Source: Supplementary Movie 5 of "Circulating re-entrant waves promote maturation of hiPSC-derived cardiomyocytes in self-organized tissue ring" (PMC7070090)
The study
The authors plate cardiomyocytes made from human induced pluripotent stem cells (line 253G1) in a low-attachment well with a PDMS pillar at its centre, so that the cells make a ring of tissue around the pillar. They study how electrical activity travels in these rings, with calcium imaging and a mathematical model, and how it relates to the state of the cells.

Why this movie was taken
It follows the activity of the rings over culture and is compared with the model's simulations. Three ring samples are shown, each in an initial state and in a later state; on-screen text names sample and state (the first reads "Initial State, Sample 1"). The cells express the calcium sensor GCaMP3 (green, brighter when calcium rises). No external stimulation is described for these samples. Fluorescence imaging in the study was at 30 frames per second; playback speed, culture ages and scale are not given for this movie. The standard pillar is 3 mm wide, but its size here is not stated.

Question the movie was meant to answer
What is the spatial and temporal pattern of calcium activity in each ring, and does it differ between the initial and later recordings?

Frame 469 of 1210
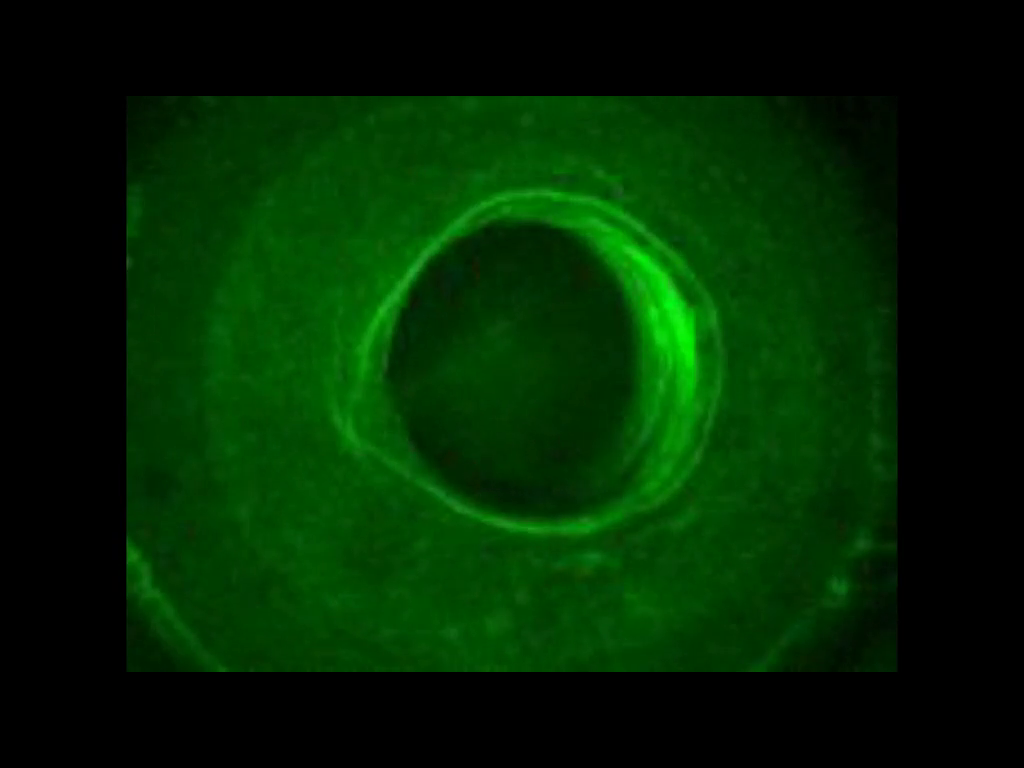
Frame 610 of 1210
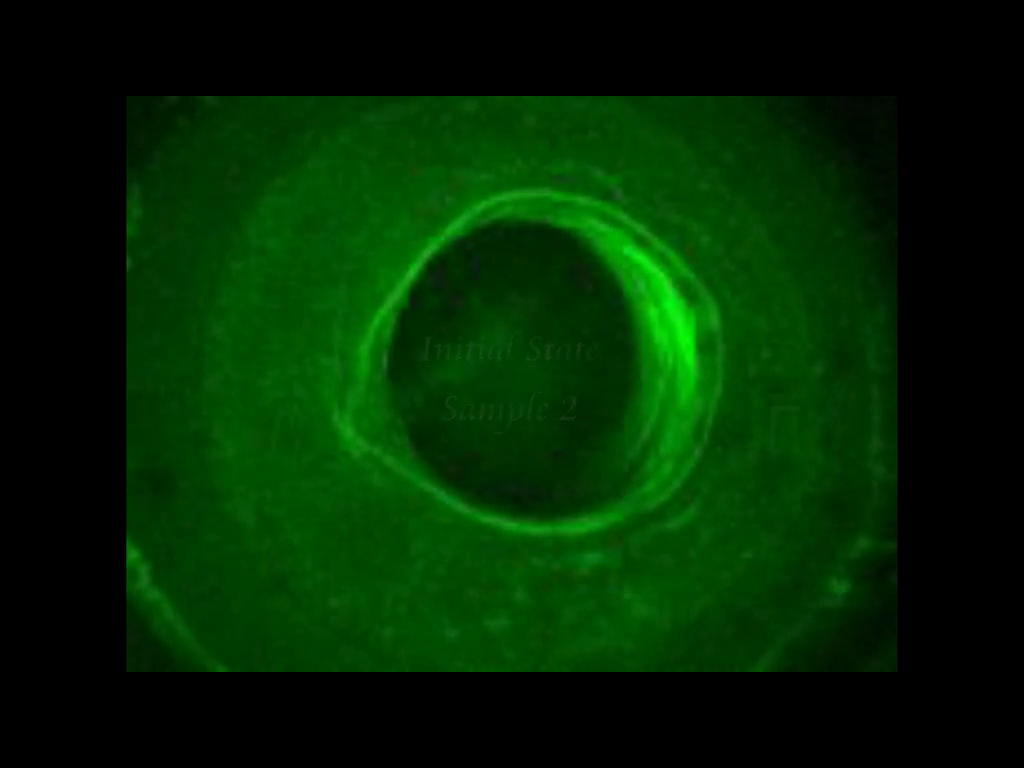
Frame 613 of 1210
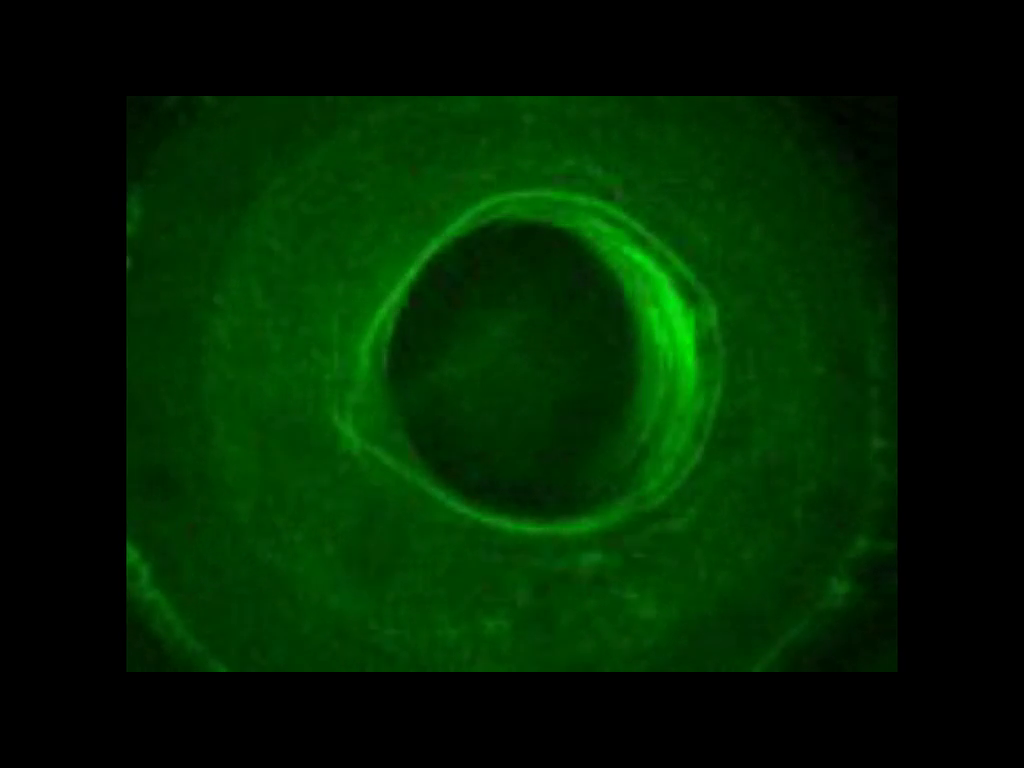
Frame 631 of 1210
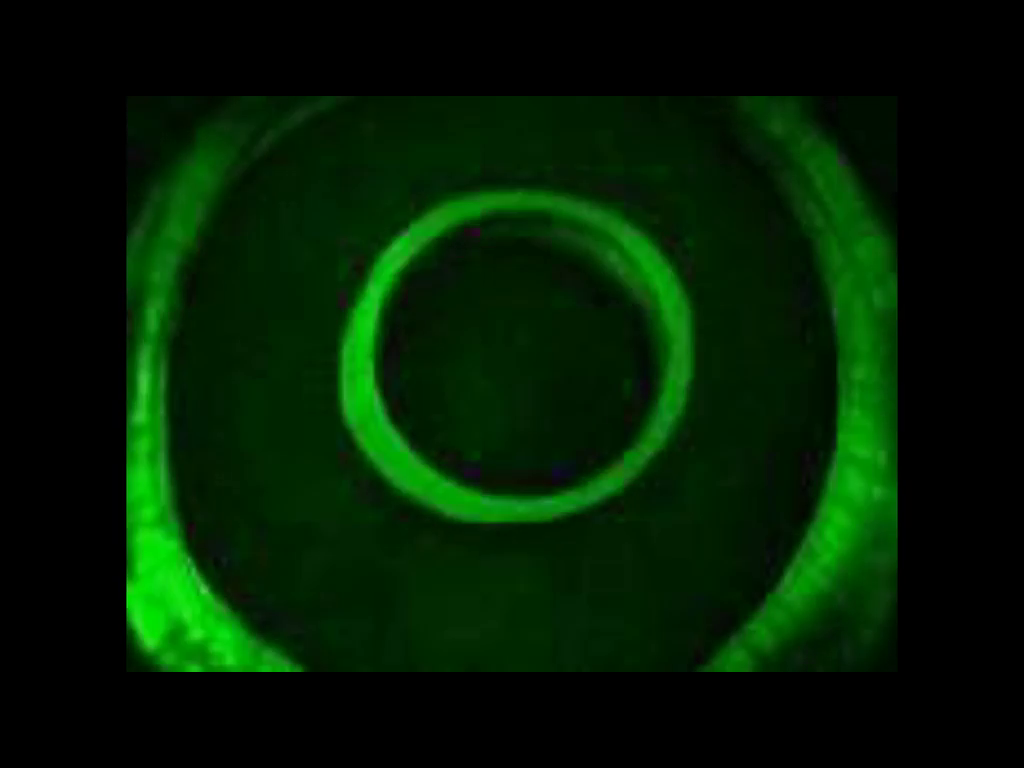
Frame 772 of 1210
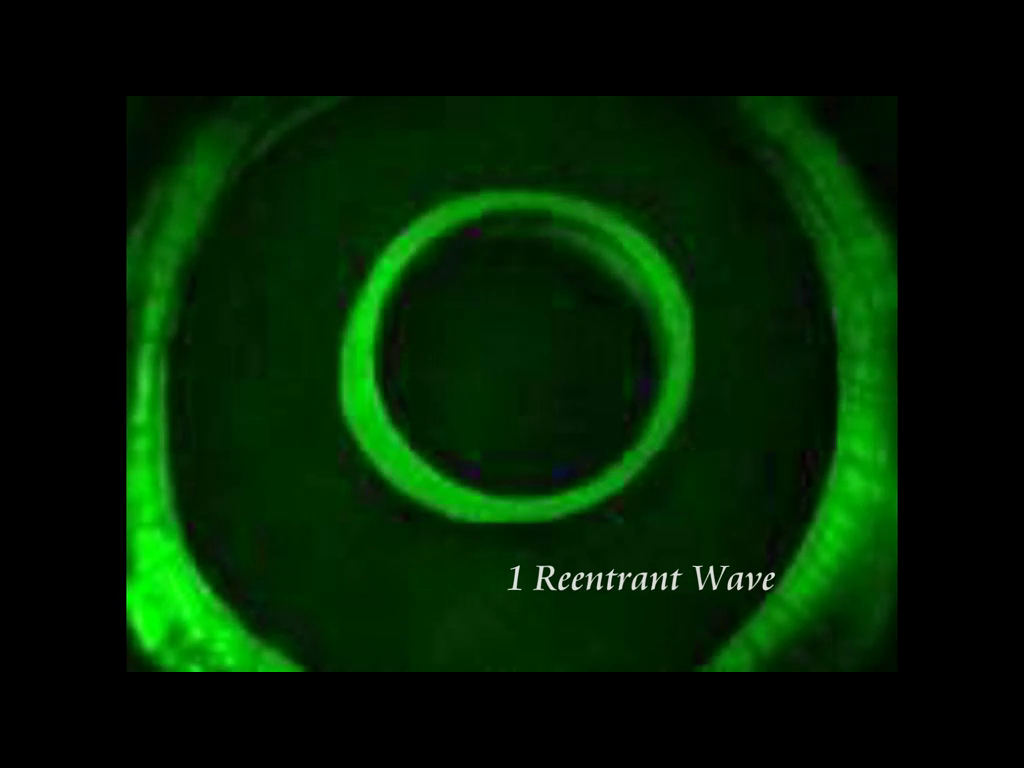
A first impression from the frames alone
The re-excitation interval is nearly kept through compaction while wave number and speed change. The measured intervals are 10.4 then 10.8 frames in Sample 2 and 10.4 then 10.1 in Sample 3, and Sample 1's sheet also fires at about 10.5. In Sample 2 the path near the pillar goes from three waves with 31-frame laps to one wave with a 10.8-frame lap, a threefold speed gain with little change of interval. In a fixed circuit, faster conduction alone should shorten the lap and the interval. Losing waves while speed rises would offset this, so the interval may sit near a limit set by cell recovery. This is inference, because the transition is not shown.

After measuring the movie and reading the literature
Beat interval hardly changes as heart-cell sheet compacts
In two of three heart-cell samples the beat interval stayed within 5% after the loose sheet pulled into a tight ring, but the third sample did not keep it and rings in other movies differ or drift, so a limit set by cell recovery is not supported and the cause is untested.

The cause cannot be tested here: no movie shows the transition, no drug changed refractoriness, and only one movie shows sheets. What can be tested is the match, and it holds in 2 of 3 samples. The loose sheets of Samples 1, 2 and 3 fire every 10.52, 10.36 and 10.38 frames, and the later rings of Samples 2 and 3 every 10.85 and 10.11. Sample 1 is a direct exception: its zero-wave ring fires about every 132 frames.

In Sample 2, three waves circle next to the pillar before compaction and one after, with all 200 bootstraps agreeing on every path in the inner band up to 13 quarter-scale pixels. The lap falls from 31 to 10.8 frames; part of this is a shorter path, so speed rises about 2.5-fold. In Sample 3 the net count goes from zero against the pillar to two outside, and the ring has two. A speed gain there is not established, because the only comparison mixes two methods. In two of three sheets the count clearly changes with distance from the pillar, so free spiral cores lie within the tissue; Sample 1's is less secure. That these cores set the shared sheet interval is inference.

The proposed explanation, a limit set by cell recovery, is not supported in formed rings. Of seven ring recordings with circulating waves, three lie more than 5% from the sheet value, at 8.3, 8.3 and 11.7 frames; the two at 8.3 may be one ring. Four come within about 5%, including Movie 3 at 10.88 and Movie 6 late in its clip, which speaks for a loose tendency. In Movie 6 one wave persists while its interval falls from 11.43 to 10.15 frames; warming was not excluded. The paper's electrode data, from other rings, put the refractory period near 155-170 ms at 2.3-2.6 Hz, leaving most of the cycle recovered.

The simplest account is known physics: interval equals circuit length divided by wave number times speed, and speed rises when cells wait longer. The source paper plots one, two and three waves at about 2.26, 1.55 and 0.93 cm/s, and the companion model writes the relation and explains loss of waves as coupling strengthens. I estimate 2-3% for both rings to land so close by chance, from day-6 spreads; ages are unknown and the test is post hoc.

The sheet intervals were not found in the text and figures I opened, so the measurement is new but its lesson is limited. Continuous imaging through compaction in many wells would decide whether early spirals bias the final rate.

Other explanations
1. Interval near a refractory limit throughout (first reader). For: three sheets within 1.5%, 2 of 3 samples kept, 4 of 7 ring recordings within about 5%. Against: refractory period well below the interval in other rings, 3 of 7 ring recordings outside, drift in Movie 6, Sample 1's ring at ~132 frames. Not directly tested; may hold for the sheets. ~15%.
2. Pure coincidence of spiral re-entry before and unrelated circuit re-entry after. From published day-6 rates (2.40±0.49 Hz, 3.30±0.39 Hz; sheets 2.9 Hz) I estimate ~2-3% for both rings to fall within 5% by chance, which speaks against it; ring age unknown and the test is post hoc. ~15%.
3. Artefact (flicker, aliasing, display timing). Against: phase varies across the tissue, only tissue carries the signal, other movies give other intervals. ~5%.

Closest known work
PMC7031392 (opened; companion model, same group), the nearest: pi x d = v x (APD + DI) x n with restitution; reports that experimentally wave number fell and beat frequency rose with culture time; stronger coupling gives faster waves and loss of high wave numbers. Same: the link among length, speed, number and interval. Differs: formed rings only, frequency rises with coupling, no early sheet.
PMC7070090 (source, opened): same relation in ring data, no sheet interval.
PMC10850789 (passages only): travelling waves in closed-loop monolayers, 220±74 bpm at day 6; the passages read give no compaction comparison.
Left as new: only the measured sheet intervals (3 sheets) and the near-match in 2 of 3 samples. Searches in checks gave no title or opening reporting this.

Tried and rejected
Circles about a fitted centre gave unstable winding near the pillar because the hole is off centre; replaced by contours parallel to the inner edge. Path length/(winding x interval) was rejected as a sheet speed for S1 and S3 because waves run both ways there. My earlier speed gain for S3 was withdrawn because it compared two methods, one biased low. Harmonic aliasing cannot settle the 4.2-frame alias. Movie 4's simulations were viewed, not used as tissue evidence.

